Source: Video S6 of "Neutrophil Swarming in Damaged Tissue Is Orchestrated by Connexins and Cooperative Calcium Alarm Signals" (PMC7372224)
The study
The authors wound the tail region of living, anaesthetised larvae about 3 days old, by two-photon laser or mechanically, film the neutrophils, and test what connexin-43 (Cx43) channels do in them.

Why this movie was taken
It tests Cx43 inhibition. Neutrophils express the calcium sensor GCamp6F (white, brighter when calcium rises); propidium iodide (PI, red, parts 1 and 3) marks cells with broken membranes. Five parts follow one another, with title cards: (1) laser wound, 50 µM carbenoxolone (CBX, connexin channel blocker), bar 25 µm; (2) mechanical wound, CBX, spinning disk, from about 10 min after wounding, bar 50 µm; (3) laser wound, cx43 morpholinos, bar 50 µm; (4) laser wound, control sibling (left) and neutrophils expressing dominant-negative Cx43 with mCherry (right), bar 25 µm; (5) four close-ups, 50 to 75 µm wide: CBX, morpholino, then two dominant-negative; arrows mark dim neutrophils meeting bright ones. Parts 1 to 4: 30 s per frame. Clocks may restart between parts.

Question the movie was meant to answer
With Cx43 inhibited, how do neutrophils move and gather at a wound, and what does their calcium do there and on contact with other cells?

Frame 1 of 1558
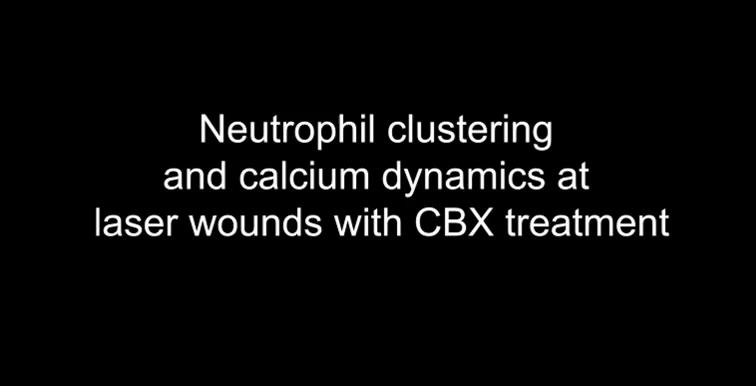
Neutrophils in a 3-day-old zebrafish larva patrol the tissue and crawl by actin-driven protrusion toward damage. From other work, broken cells at a wound release ATP and other danger signals. The first neutrophils to arrive, especially ones that die there, can recruit others by relayed attractants such as leukotriene B4, so that the cells pile into a cluster. Calcium is a likely link in this relay, because a sustained rise activates the enzymes that make LTB4. Cx43 forms hemichannels that can release ATP, and gap junctions that can join touching cells. ATP acting on purinergic receptors could let calcium into neighbouring neutrophils and amplify the alarm.

The experiment blocks that step. CBX inhibits connexin channels broadly, in pannexins and in the surrounding tissue too, so the later morpholino and the neutrophil-expressed dominant-negative Cx43 are needed to narrow down the channel and the cell type. GCamp6F will report calcium inside neutrophils, and PI will mark cells whose membranes have ruptured. The thing to watch is whether neutrophils still reach the wound but fail to light up or gather there.

No cells are visible yet: this title card only announces the CBX-treated laser wound, so the neutrophils' starting state is still unknown.

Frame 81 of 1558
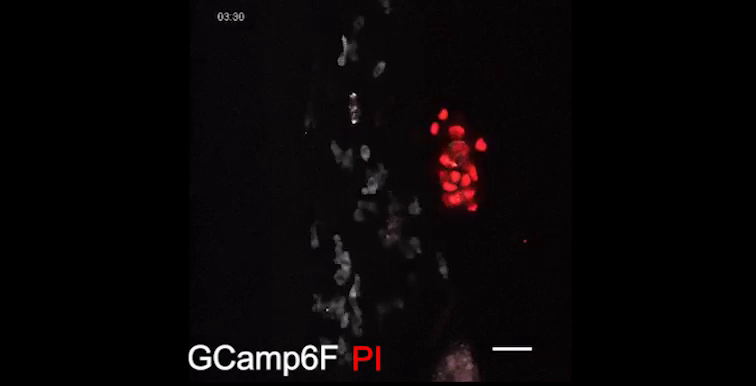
The laser wound sets off a fast, transient calcium alarm in neutrophils still in the caudal hematopoietic tissue (CHT), despite CBX. They rest at low calcium at 00:00. By 01:00, PI fills a compact patch of nuclei in the ventral fin, showing ruptured cells, and GCamp6F has flared in many neutrophils across a gap of tens of micrometres. Several others, mostly deeper in the CHT or farther along it, stay dim.

Cells this far away respond without touching the wound, so a diffusing signal is likely. ATP spilling directly from lysed cells would be fast enough, and would not need connexin channels. CBX therefore does not abolish this first wave, although without a control here a partial effect remains possible.

By 03:30 calcium is back near baseline, probably as pumps clear it and the trigger fades or receptors desensitise. A few more nuclei at the wound edge take up PI, but no neutrophil has reached the wound, so recruitment and later calcium signalling there remain untested.

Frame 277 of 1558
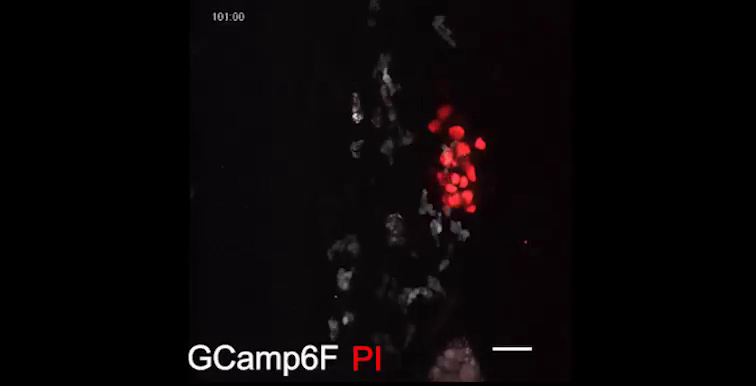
With CBX present, neutrophils still find the wound, but their arrival does not build into a swarm. By 20:00 the first cells have left the CHT and reached the PI-marked dead cells. By 35:00 several sit at the wound margin, and others keep crawling through the nearby tissue up to 101:00. Motility and sensing of wound attractants therefore persist, probably guided by cues from damaged tissue.

The neutrophils at the wound remain a loose, changing handful rather than a growing cluster. Their GCamp6F stays near the level of cells far away throughout, and none flares as the CHT cells did at 01:00; only a flash shorter than a minute or so could have escaped. The steady, speckled, immobile bodies are probably autofluorescent pigment cells. The PI patch reaches its full extent by about 05:00 and then stays flat, so there is no sign of arriving neutrophils rupturing.

This fits early cells failing to sustain calcium and relay attractants such as LTB4. A small wound or lack of a pioneer death could look similar, so controls are needed.

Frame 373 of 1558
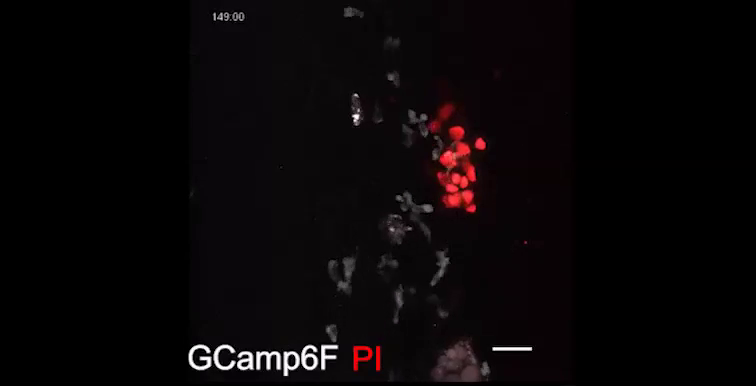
Under CBX, neutrophils keep visiting the dead tissue but do not commit to it, even two and a half hours after wounding. A few line the CHT-facing side of the PI-marked cells at 108:30, two or three press on its lower edge at 132:30, and by 141:30 a loose group forms nearby and one cell reaches the fin side. At 146:00 three or four others with branched protrusions crowd together at the upper edge, yet by 149:00 they are already separating and the group below has thinned to two or three. Polarity and crawling therefore still work; what is missing is retention.

Cells contacting the wound or each other show no clear GCamp6F rise, and the PI patch does not grow, so I see no sign of newly ruptured neutrophils. In other work, clustered neutrophils hold high calcium and make LTB4; without that relay, short encounters probably fail to amplify. Fading wound cues or debris covered by unlabelled macrophages could also explain the turnover at this late stage.

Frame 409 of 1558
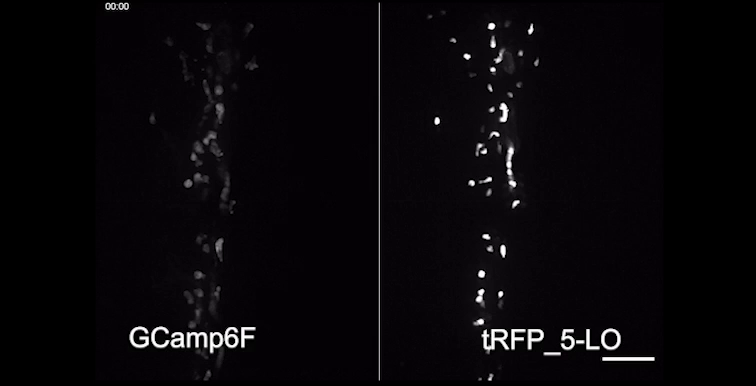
The movie now turns to a new CBX-treated larva with a mechanical fin wound. At the clock's start, about 10 min after injury, most of its neutrophils are still in the CHT and have not gathered. They lie strung along the tissue, some end to end in a file that may follow a vessel, while a few are scattered outside it, including one lone cell well to the side. GCamp6F is modest and fairly even, with no cell strongly lit. Any first calcium wave like the laser wound's would have been missed, so this is not an unwounded baseline.

The same neutrophils carry tRFP-tagged 5-lipoxygenase (5-LO), which starts LTB4 synthesis. In other work, calcium and membrane stress move 5-LO to the nuclear envelope, so relocation, rather than brightness, would report activation. Here it fills compact bodies, smaller than the GCamp6F outlines, probably nuclei. No rims are evident, though they would be hard to resolve at this scale. Without PI, dead cells cannot be placed.

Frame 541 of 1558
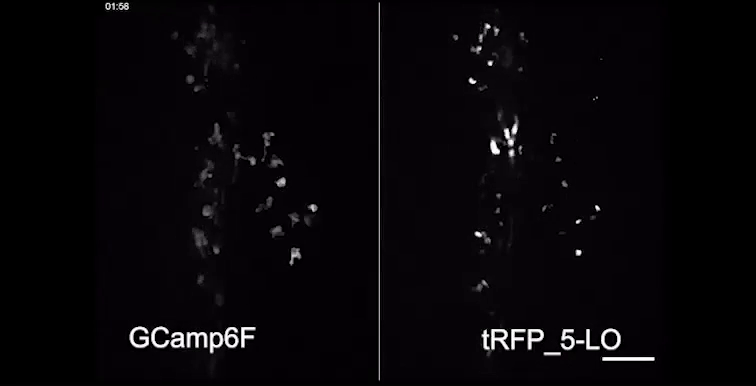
Despite CBX, neutrophils leave the CHT and enter the fin, probably following wound cues, and they meet repeatedly without building a lasting swarm. Two cells are out by 00:07 and about half a dozen by 00:52. From 00:55 they form groups of roughly four to six, a ring at 01:07, a tighter knot around 01:19 to 01:25 and a chain at 01:37, but each loosens within minutes. One more knot at 01:55 has broken into roughly ten scattered cells by 01:58.

Sustained calcium is still possible in single cells. The leading fin neutrophil has far brighter GCamp6F than nearly all CHT cells from 00:07 to at least 00:43, while its companion meets it several times and mostly stays dimmer. Two neighbours both flare at 00:53, and a touching pair is bright at 01:01, so some local sharing may survive. After that the groups are only moderate and uneven, even when packed. The leader's tRFP_5-LO matches the brightest CHT cells, so better optical access or expression may explain part of its signal.

This suggests that CBX spares calcium entry in individual cells but weakens its spread or persistence in groups. tRFP_5-LO remains in compact bodies, with no nuclear-envelope rim resolved, so LTB4 production cannot be judged. A weak wound stimulus also remains possible.

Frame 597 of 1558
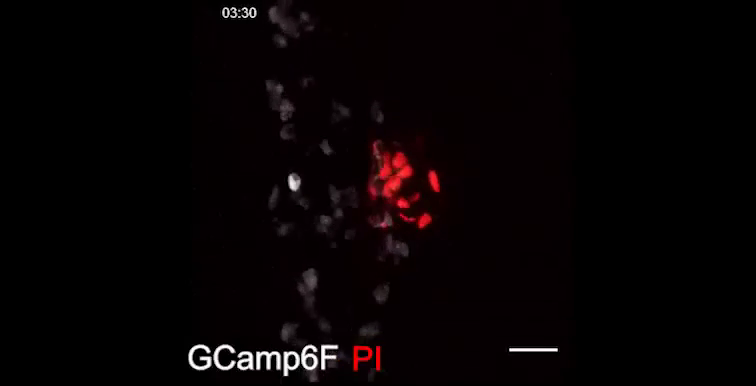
In this new larva, a cx43 morpholino blocks translation of Cx43 itself, a more specific test than CBX, though it acts in every tissue. Knockdown does not abolish the early alarm: at 00:30 GCamp6F flares in several CHT neutrophils, before PI has visibly filled any nucleus. By 02:00 most have dimmed and PI marks the ruptured cells, and by 03:30 nearly all neutrophils are back at low calcium. A signal released at the moment of damage, perhaps ATP, can therefore reach cells at a distance without normal Cx43 levels.

At 03:30 about ten nuclei are PI-filled, and the dim neutrophils along the CHT-facing edge of this patch show no calcium rise despite their proximity. One neutrophil holds strong GCamp6F, yet it lies in the CHT roughly 80 µm from the edge of the dead cells while its neighbours stay dark. Nothing was bright there at 02:00, so this is probably a late or spontaneous flash in one cell, rather than a remnant of the wave.

The neutrophils at the edge may be residents or first arrivals, and the faint PI overlap in one could be a dead cell beneath it, so neither recruitment nor neutrophil death can be judged yet.

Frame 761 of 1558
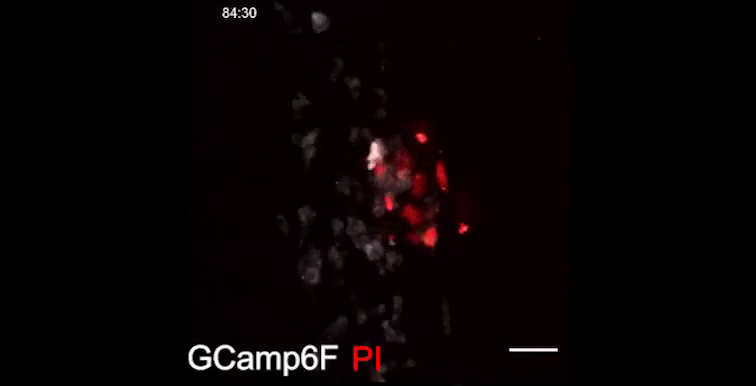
With Cx43 knocked down, neutrophils at the wound do raise calcium and for a while a small group lights up together, but the alarm does not hold or build a large swarm. A cell at the upper edge brightens by 06:30. A dim newcomer touches the site at 11:00, and by 12:30 three to five pressed-together cells on the CHT-facing side are bright. Their GCamp6F stays high but uneven until about 31:00, while neutrophils a few cell lengths away stay dim.

The shared signal then breaks up. Two bright cells remain at 38:00, none at 42:30, and three separate ones flare at 48:30 before fading. The site is mostly quiet until neutrophils flash again at different places between 72:30 and 84:30, usually one at a time and for a few minutes or less. Other dim neutrophils keep collecting loosely along the lower edge.

Some relay therefore seems to survive, perhaps through incomplete knockdown; what is weakened is its persistence and reach, as expected if less ATP leaves through Cx43. Contact with debris could also trigger single cells. PI overlaps some bright cells, and small PI fragments appear near the CHT-facing edge. This could mean debris uptake, overlap or neutrophil death, so a pioneer death is not established.

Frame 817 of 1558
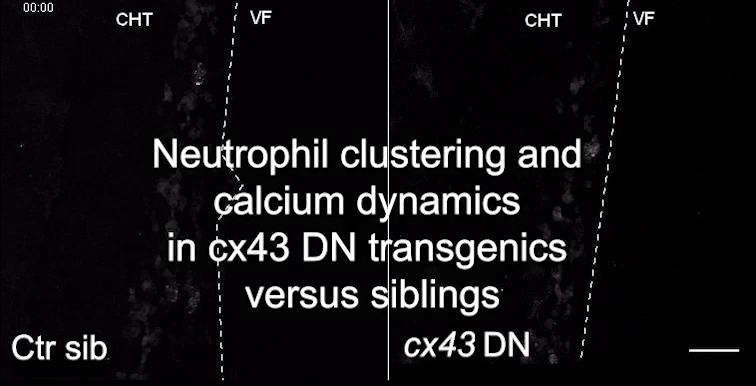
Neutrophils in both larvae start this comparison in the CHT at low calcium: at 00:00 GCamp6F is dim in almost every cell, and none is visible in the ventral fin (VF). A few speckled bodies are slightly brighter, with no obvious flare in either fish. This similar starting point matters, because later differences in gathering or calcium could not easily be blamed on neutrophils already activated or already in the fin.

This is the cell-specific test that CBX and the morpholino could not give. Dominant-negative subunits probably join normal Cx43 subunits and disable the shared channels, but only in neutrophils, so the wounded tissue should keep its own Cx43. The control sibling also supplies the missing normal response to a laser wound.

Without PI here, rupture of tissue cells or a pioneer neutrophil cannot be scored directly. No response to the wound is visible yet.

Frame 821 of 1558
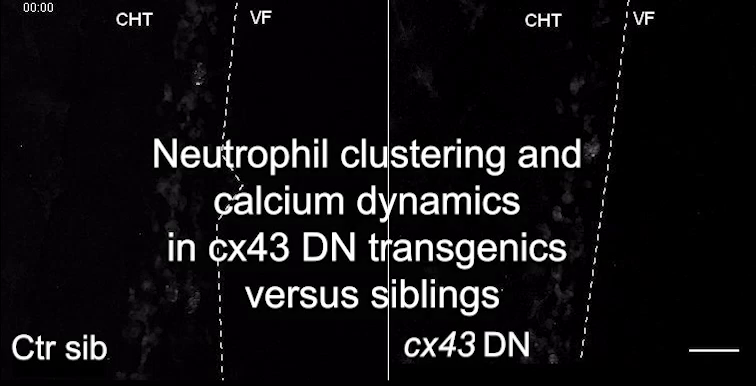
Neither larva's neutrophils have had time to respond. The clock still reads 00:00 and the same moment is being held, so the unchanged dim GCamp6F in the CHT is not evidence that calcium stays stable after wounding. It only confirms the shared starting point: low calcium in both control and dominant-negative neutrophils, and none visible in the ventral fin.

The drawn CHT-fin boundary bulges toward the fin in the control but runs straight in the dominant-negative larva. This could be normal anatomy or tissue distorted near the wound, so the two injuries may not match exactly in position or size. If Cx43 in neutrophils drives the relay, control cells should go on to share sustained calcium and cluster, while dominant-negative cells may still arrive but fail to do so.

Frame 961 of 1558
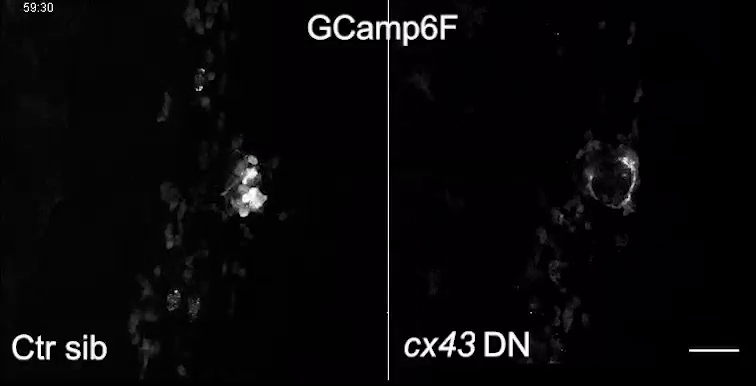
Both larvae first show the same distant alarm: at 00:30 about a dozen CHT neutrophils flare in the control and in the dominant-negative fish. By 01:00 it has gone in the control and lingers in only a few dominant-negative cells. Sensing damage and raising calcium thus do not need neutrophil Cx43.

The difference appears at the wound. Two control pioneers are strongly bright in GCamp6F by 10:00, several bright cells form a tight group by 19:00, and about half a dozen are packed together by 25:00. The cluster is still lit at 59:30, though unevenly, while neutrophils in the CHT stay dim. Rounding in place suggests that arriving cells stop crawling and stay.

Dominant-negative neutrophils also reach the wound, but most remain dim and loosely arranged around it. Individual cells light briefly, one at 28:00 on the lower rim and one from 46:00 to about 50:30 on the upper rim, without neighbours joining or a cluster growing. What fails is sharing the rise and holding it in a group. The persistent rim, there by 01:00, is probably laser-damaged tissue rather than calcium.

Because only neutrophils carry the block, their own Cx43 probably supports the relay, perhaps through ATP release. One larva per condition leaves wound differences possible.

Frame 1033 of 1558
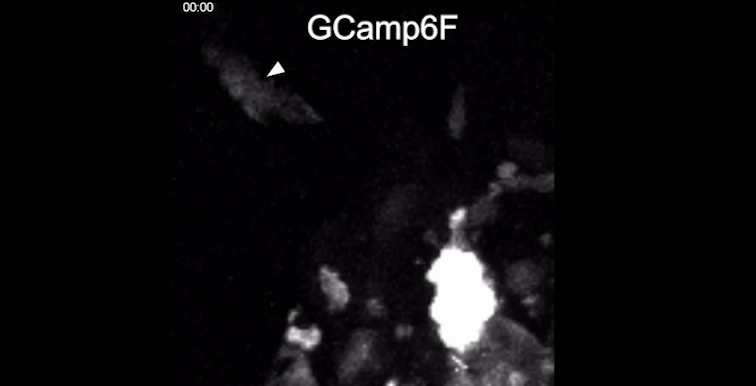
Under CBX, a single neutrophil, or perhaps two pressed together, can still reach very high calcium: GCamp6F is saturated across one compact, ragged body, while most cells around it are dim or moderate. This close-up asks whether such a cell passes its calcium on by touch. The arrowed neutrophil is the test cell: dim, stretched out as if crawling, and still tens of micrometres away, so its low calcium here is only the "before" state.

A dim body already seems to border the bright cell's lower side without sharing its signal, an early hint that contact alone is not enough. If so, blocked channels probably keep ATP or small messengers from reaching the neighbour, though the two may only overlap in depth or the dim area may be damaged tissue. The bright cell might also be dying, which cannot be judged without PI.

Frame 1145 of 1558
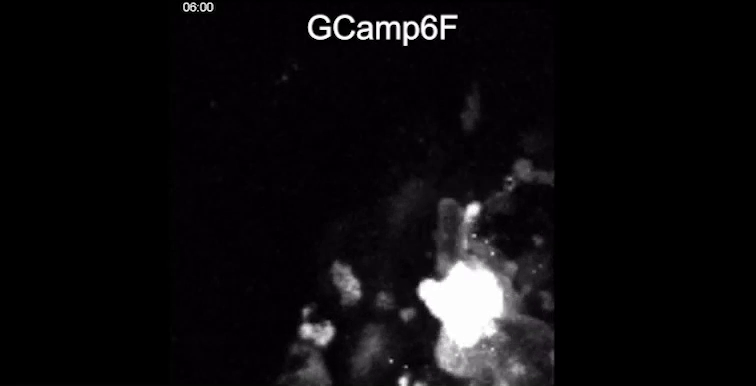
The arrowed neutrophil finds and reaches the calcium-high cell under CBX, but does not take up its lasting alarm. At 00:30 it extends a thin front toward that cell, by 02:30 it is a long dumbbell with its leading end close by, and at 03:00 the front lies alongside. It then pulls in its rear, covering roughly 30 to 45 µm in about three and a half minutes, so polarity, contractility and sensing of some attractant survive CBX.

At 03:30 the newcomer's signal rises clearly where it meets the bright body, far below saturation, and by 04:00 it is dim again although it stays beside it to 06:00. This could be a small, short-lived calcium rise or a contracted, thicker cell. Either way nothing sustained is handed over, probably because blocked channels release too little ATP, though some of the contact may be overlap in depth.

Another body below the bright cell does not stay low: it flashes to saturation at 00:30, 01:30 and again at 04:30 to 05:00, then fades each time. Intermittent calcium spikes next to a calcium-high cell are thus still possible under CBX. The bright cell keeps changing shape and pushes out a lobe, so it is not an inert corpse, though a dying cell can also bleb.

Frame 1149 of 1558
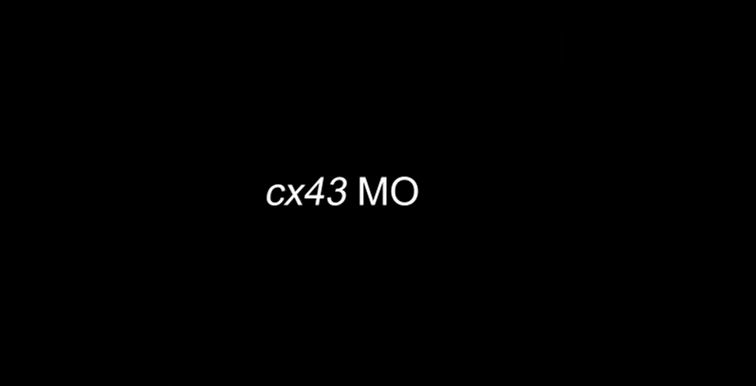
The contact test now passes to Cx43-knockdown neutrophils. No cells are visible behind this title card, so nothing about their calcium can be read yet. The change of inhibitor matters: CBX also blocks pannexins, another route for ATP release, whereas the morpholino targets Cx43 itself, though in every tissue. If a dim knockdown neutrophil also touches a calcium-high one and stays dim, the failed transfer can more safely be put down to Cx43. If it lights up, pannexins or residual Cx43 could be carrying the signal.

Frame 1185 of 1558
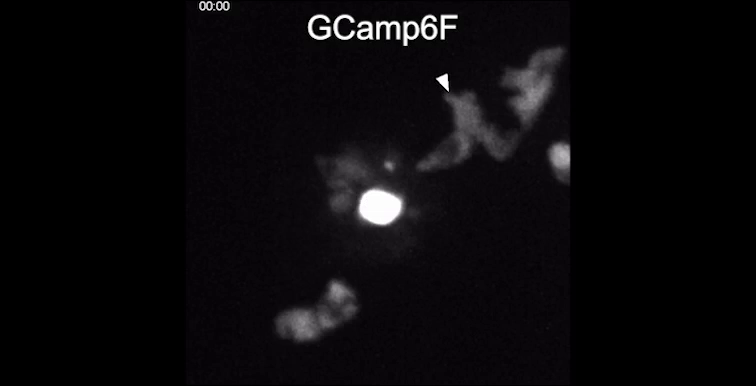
With Cx43 knocked down, one neutrophil holds extreme calcium while its neighbours stay low, so this pair starts much as the CBX pair did. The calcium-high cell saturates GCamp6F and is small, round and smooth, roughly 6 to 8 µm across. It has no clear protrusions, unlike the ragged CBX cell, so it has probably stopped crawling. It could also be dying, with calcium leaking in unchecked, and without PI here I cannot tell.

The arrowed neutrophil is dim and forked, with several protrusions, as in a cell exploring directions. One arm already points at the bright cell and ends only about 5 µm short of it. ATP released there should cross that gap within a second or so, yet the arm is no brighter than the rest of the cell. A dim, irregular body, perhaps another neutrophil, already borders the bright cell without sharing its signal, although it may lie at another depth. This is a single moment, so the contact test is still to come.

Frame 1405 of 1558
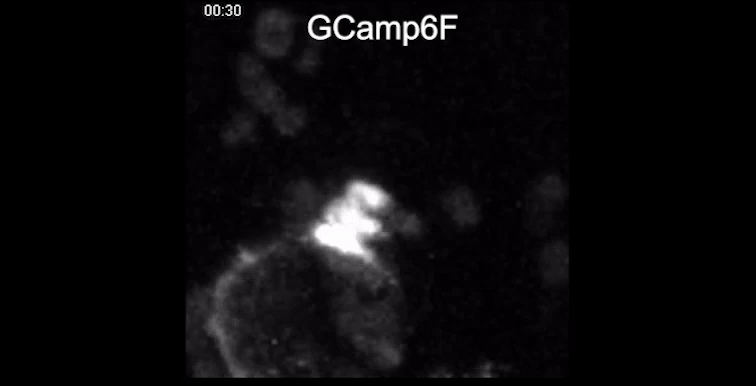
A Cx43-knockdown neutrophil repeats the failed handover seen under CBX, though not in complete silence. At 02:30 an elongated cell, probably the arrowed one, arches past the calcium-high cell, and from 03:30 to 04:30 it lies against it with GCamp6F up to about twice the starting level. By 05:30 that has partly faded, and at 06:00 a forked neutrophil, perhaps the same one, presses against the bright cell's other side. A weak, passing rise or a thicker cell body are both possible, but nothing approaches the partner's saturation. Crawling and attraction persist. The bright cell stays round and its lit area shrinks by about half over the sequence, which strengthens the case that it is dying.

The test then moves to neutrophil-only inhibition. With dominant-negative Cx43, a lobed, calcium-high body, one cell or several pressed together, sits on the rim of probable laser damage. The four arrowed neutrophils around it are very dim, and at 00:30 the nearest, almost touching, is still dim. This suggests that neutrophils' own Cx43 is needed to pass on the alarm, though 30 s is a short test and contact is not yet certain.

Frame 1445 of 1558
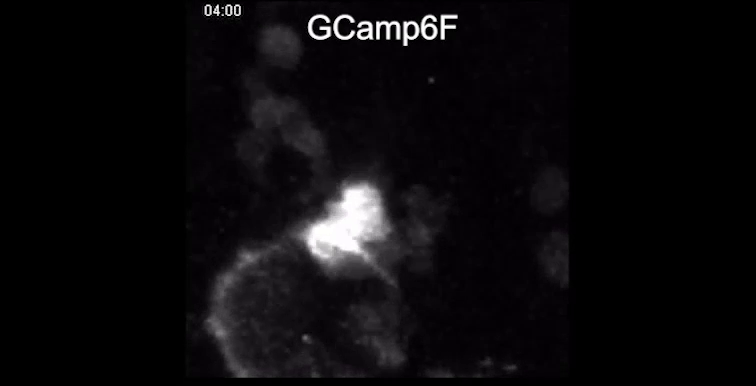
Neutrophils with dominant-negative Cx43 now come right up against the calcium-high body and mostly stay dark, which strengthens the case that neutrophils' own Cx43 helps pass on the alarm. At 01:00 two dim cells drape over its upper side, and others lie beneath it at 01:00 and 03:00. Another neutrophil crawls in from the side, opposite the wound rim's long arc, and is beside it by 04:00, still low in GCamp6F. Minutes of close apposition without a matching rise suggest that little ATP or calcium signal crosses, although some contacts may be overlap in depth.

The base of the bright body stays saturated on the rim, while its upper lobe disappears at 01:00, returns sideways at 01:30 and stands upright from 02:30. It could be one cell retracting and re-extending, or a second neutrophil whose calcium dips and recovers. In the second case, local sharing is not entirely abolished. Either way, the movement shows that it is probably still alive.

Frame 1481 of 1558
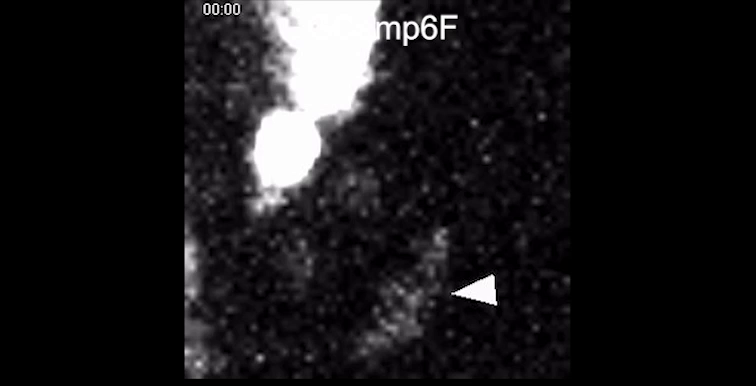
A second dominant-negative example starts with calcium-high neutrophils next to a very dim one, before the two meet. At 00:00 a compact, rounded body saturates GCamp6F and touches a larger saturated mass. A small, ragged process, much dimmer, extends from its far end and could be a trailing tail, a bleb or part of another cell. The arrowed neutrophil is stretched out as if crawling, roughly 20 µm from the rounded body, and barely rises above background. The display is stretched enough to show noise, so saturation here need not mean higher calcium than in the earlier pairs.

The two touching bright bodies are a caution. If they are separate neutrophils, they may have shared calcium despite the block, perhaps because it is incomplete, or each may have responded to the wound alone. Low calcium in the arrowed cell is only the "before" state; whether it moves in, and stays dim on contact, is still to be seen.

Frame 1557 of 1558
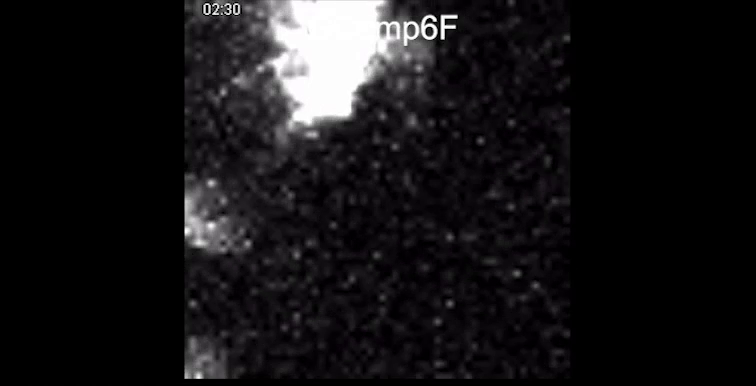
The arrowed dominant-negative neutrophil reaches the calcium-high mass quickly but does not take up its alarm. At 00:30 it is already heading inward behind another dim neutrophil. By 01:00 a thin, bent strip, probably the two in file, touches the mass, and at 01:30 and 02:00 two dim bodies lie one behind the other along its flank. At 02:30 a dim body remains there while GCamp6F in the mass stays saturated. Attraction and crawling survive; the handover fails, probably because neutrophils without working Cx43 channels release too little ATP. Overlap in depth could still mimic contact.

The rounded bright body has gone within 30 s: at 00:30 only a smaller, tapering process hangs from the mass at its place, and this dims by 01:00. It probably crawled in and drew its tail behind it, so high calcium need not stop movement; a sudden calcium fall or a shift out of focus is also possible.

Across all three inhibitors, neutrophils arrive and some reach high calcium, but neighbours join only weakly, briefly or in small numbers. No control close-up is shown in this movie, so the normal rate of spread by contact is not measured here.

